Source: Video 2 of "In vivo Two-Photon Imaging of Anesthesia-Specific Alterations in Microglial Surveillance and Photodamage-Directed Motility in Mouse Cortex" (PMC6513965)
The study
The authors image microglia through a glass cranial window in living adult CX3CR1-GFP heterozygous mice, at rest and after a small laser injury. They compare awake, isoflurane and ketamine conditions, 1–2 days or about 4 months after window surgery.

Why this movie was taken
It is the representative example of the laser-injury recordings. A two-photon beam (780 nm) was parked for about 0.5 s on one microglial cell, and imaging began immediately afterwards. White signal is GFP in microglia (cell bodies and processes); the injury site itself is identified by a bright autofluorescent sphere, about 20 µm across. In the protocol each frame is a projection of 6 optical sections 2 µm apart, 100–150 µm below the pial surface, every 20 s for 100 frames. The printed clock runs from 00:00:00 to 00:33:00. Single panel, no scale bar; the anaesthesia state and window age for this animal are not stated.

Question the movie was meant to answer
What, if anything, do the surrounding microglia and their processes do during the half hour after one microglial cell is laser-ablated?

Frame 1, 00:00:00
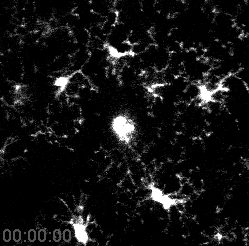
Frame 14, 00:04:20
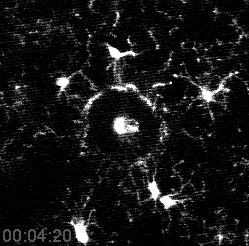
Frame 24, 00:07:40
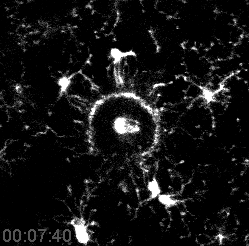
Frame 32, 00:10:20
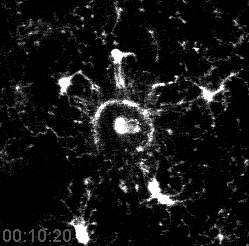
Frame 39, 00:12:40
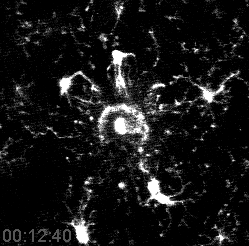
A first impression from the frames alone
The leading tips nearly stop at a common stand-off radius for about 2-3 min while the ring assembles, then set off again together. Seen: on the nearest cell's flank the front hardly changes radius between about frames 9 and 15 (02:40-04:40), staying roughly 40 µm from the centre while it sharpens and other flanks catch up. From about frame 17-20 it moves inward clearly faster as one smooth line. The notes asked whether tips would pause at the edge and later gave only an average speed. Inference: the injury may first create a zone tips do not enter (excess nucleotide or receptor desensitisation, ADP not yet formed from ATP, or damaged matrix), or tips may advance only once neighbours have joined. Simple gradient climbing predicts the closest tips should lead throughout. The radius is approximate because there is no scale bar.

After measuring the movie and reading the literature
Microglial ring closes without a shared pause
In this one lesion the ring of microglial tips closes at a nearly steady speed with no shared pause; only a few faint tips that started unusually close, in two places, held still or backed off slightly before the main front reached that distance.

The first reader saw the tips nearest the lesion stop for two to three minutes at a common distance while the ring formed, then restart together. Repetition cannot be tested, because the only other movie has no lesion. I tested the claim within this one movie by tracking the front in angular sectors.

The shared pause is not there. Between frames 9 and 15, 0 of 21 measurable sectors moved 1 px or less, and across four tracking settings the answer stayed 0. On the flank of the nearest soma the edge advanced at 1.9-3.1 px/min in that window and at 1.9-2.9 px/min afterwards. The ring's median radius falls almost linearly, at 2.1 px/min (R2 0.977), about 1.6 µm/min if the Methods pixel size applies. The tracker returned zero for a synthetic ring with a pause. A joint restart is not seen either: 3 of 21 sectors sped up more than 1.5-fold and 7 slowed.

Part of the description does fit one flank. At the upper right, the 30-40° edge stays near 33 px in frames 4-12, creeps until about frame 20 and then doubles its speed. Only two adjacent sectors show this early stall under every setting. Finer kymographs show a faint tip already inside the dark zone in the first frame, which shifts outward by a few pixels and later turns inward near the time the main front arrives. Counting the innermost early ridge around the ring, all 6 sectors starting inside 37 px held or moved outward in frames 1-10, whereas 31 of 35 starting farther out advanced. Those 6 sectors are only two clusters, so this is a hint.

The cause is untested. Early repulsion would fit the authors' statement that at some sites microglia first moved away and were then attracted. A change of optical plane, sideways growth or debris of the ablated cell are open. Waiting for neighbours is weakened because inner ridges at 155-165° creep inward before being joined, and because the link between lead and speed depends on the chosen centre.

The paper reports and plots an angle-averaged ring at constant velocity, agreeing with the ring-wide result. Its supplementary figures were not available. Slice studies measure sector fronts but average them. The headline pause should be dropped; what remains is a local, weakly supported example of a retreat the authors already mention.

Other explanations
(1) Common excluded zone, released at 4-6 min: against, 0 of 21 sectors stop in frames 9-15 and the 40-60° edges move to 33-37 px by frames 6-9. About 5%. A softer, early inner zone (before about frame 10, inside about 37 px) is not excluded: 6 of 6 inner sectors hold or retreat, but the 40-50° edge reaches 33 px by frame 6, so no hard boundary. About 20%.
(2) Leading tips wait for the front to arrive: for, the 15-35° tip turns inward roughly when the outer ridge reaches it. Against: early inner ridges with an outer ridge behind them at 155-165° creep inward before joining (0.5-1.5 px/min), and the rank correlation of radius with next speed depends on the centre (rho 0.05 to 0.85). About 12%.
(3) Slab or projection effect: the inner features are faint and the centroid angle shifts 23-37°, so different tips may enter the 12 µm slab; about 25% as contributor, untested.
(4) Sideways growth at the upper right: the band runs obliquely; about 30% as contributor.
(5) Remnant of the ablated cell's processes: possible, untested.
(6) Drift: against, mostly <=1.5 px, though outward shifts are themselves only 2-5 px.

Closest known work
Nearest: PMC6513965 (source, opened): constant-velocity ring and repulsion-then-attraction at some sites, from cumulative or angle-averaged intensity. What is left as new is only the sector detail in this movie: that the non-advancing ridges are those that start closest.
PMC6916289 (opened, passages and Fig. 4 text): slice laser ablation and ADP pipette; sector fronts are measured but plotted as the mean over sectors; convergence in about 8 min after ablation; a sector stall would be hidden.
PMC5783715 (opened at passages): same 32-sector front algorithm; no pause in the passages read.
PMC7798195 (opened at passages): slice-culture laser damage; optogenetic depolarisation slows the response; no stand-off in the passages read.
PMC4992739 (abstract only): self-generated gradients in Dictyostelium, an idea only.

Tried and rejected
Common stand-off radius (0 of 21 sectors). Arrest on the nearest-soma flank (rejected). Joint restart at frames 17-20 (3 of 21 sectors speed up more than 1.5-fold; 7 slow down). Ring-wide rule that leading fronts go slower: rho 0.73 and 0.67 with overlapping sectors, but 0.05-0.85 with non-overlapping sectors and other centres, so not claimed. Inner tips always wait for the outer front: 155-165° creeps inward first, so not claimed. Drift and duplicate frames (rejected). The first sector plots have an 18 px floor that mimics a stop late in the movie; not used for late times. Threshold tracking can switch features (e.g. 20°), so the stall count is given across settings.

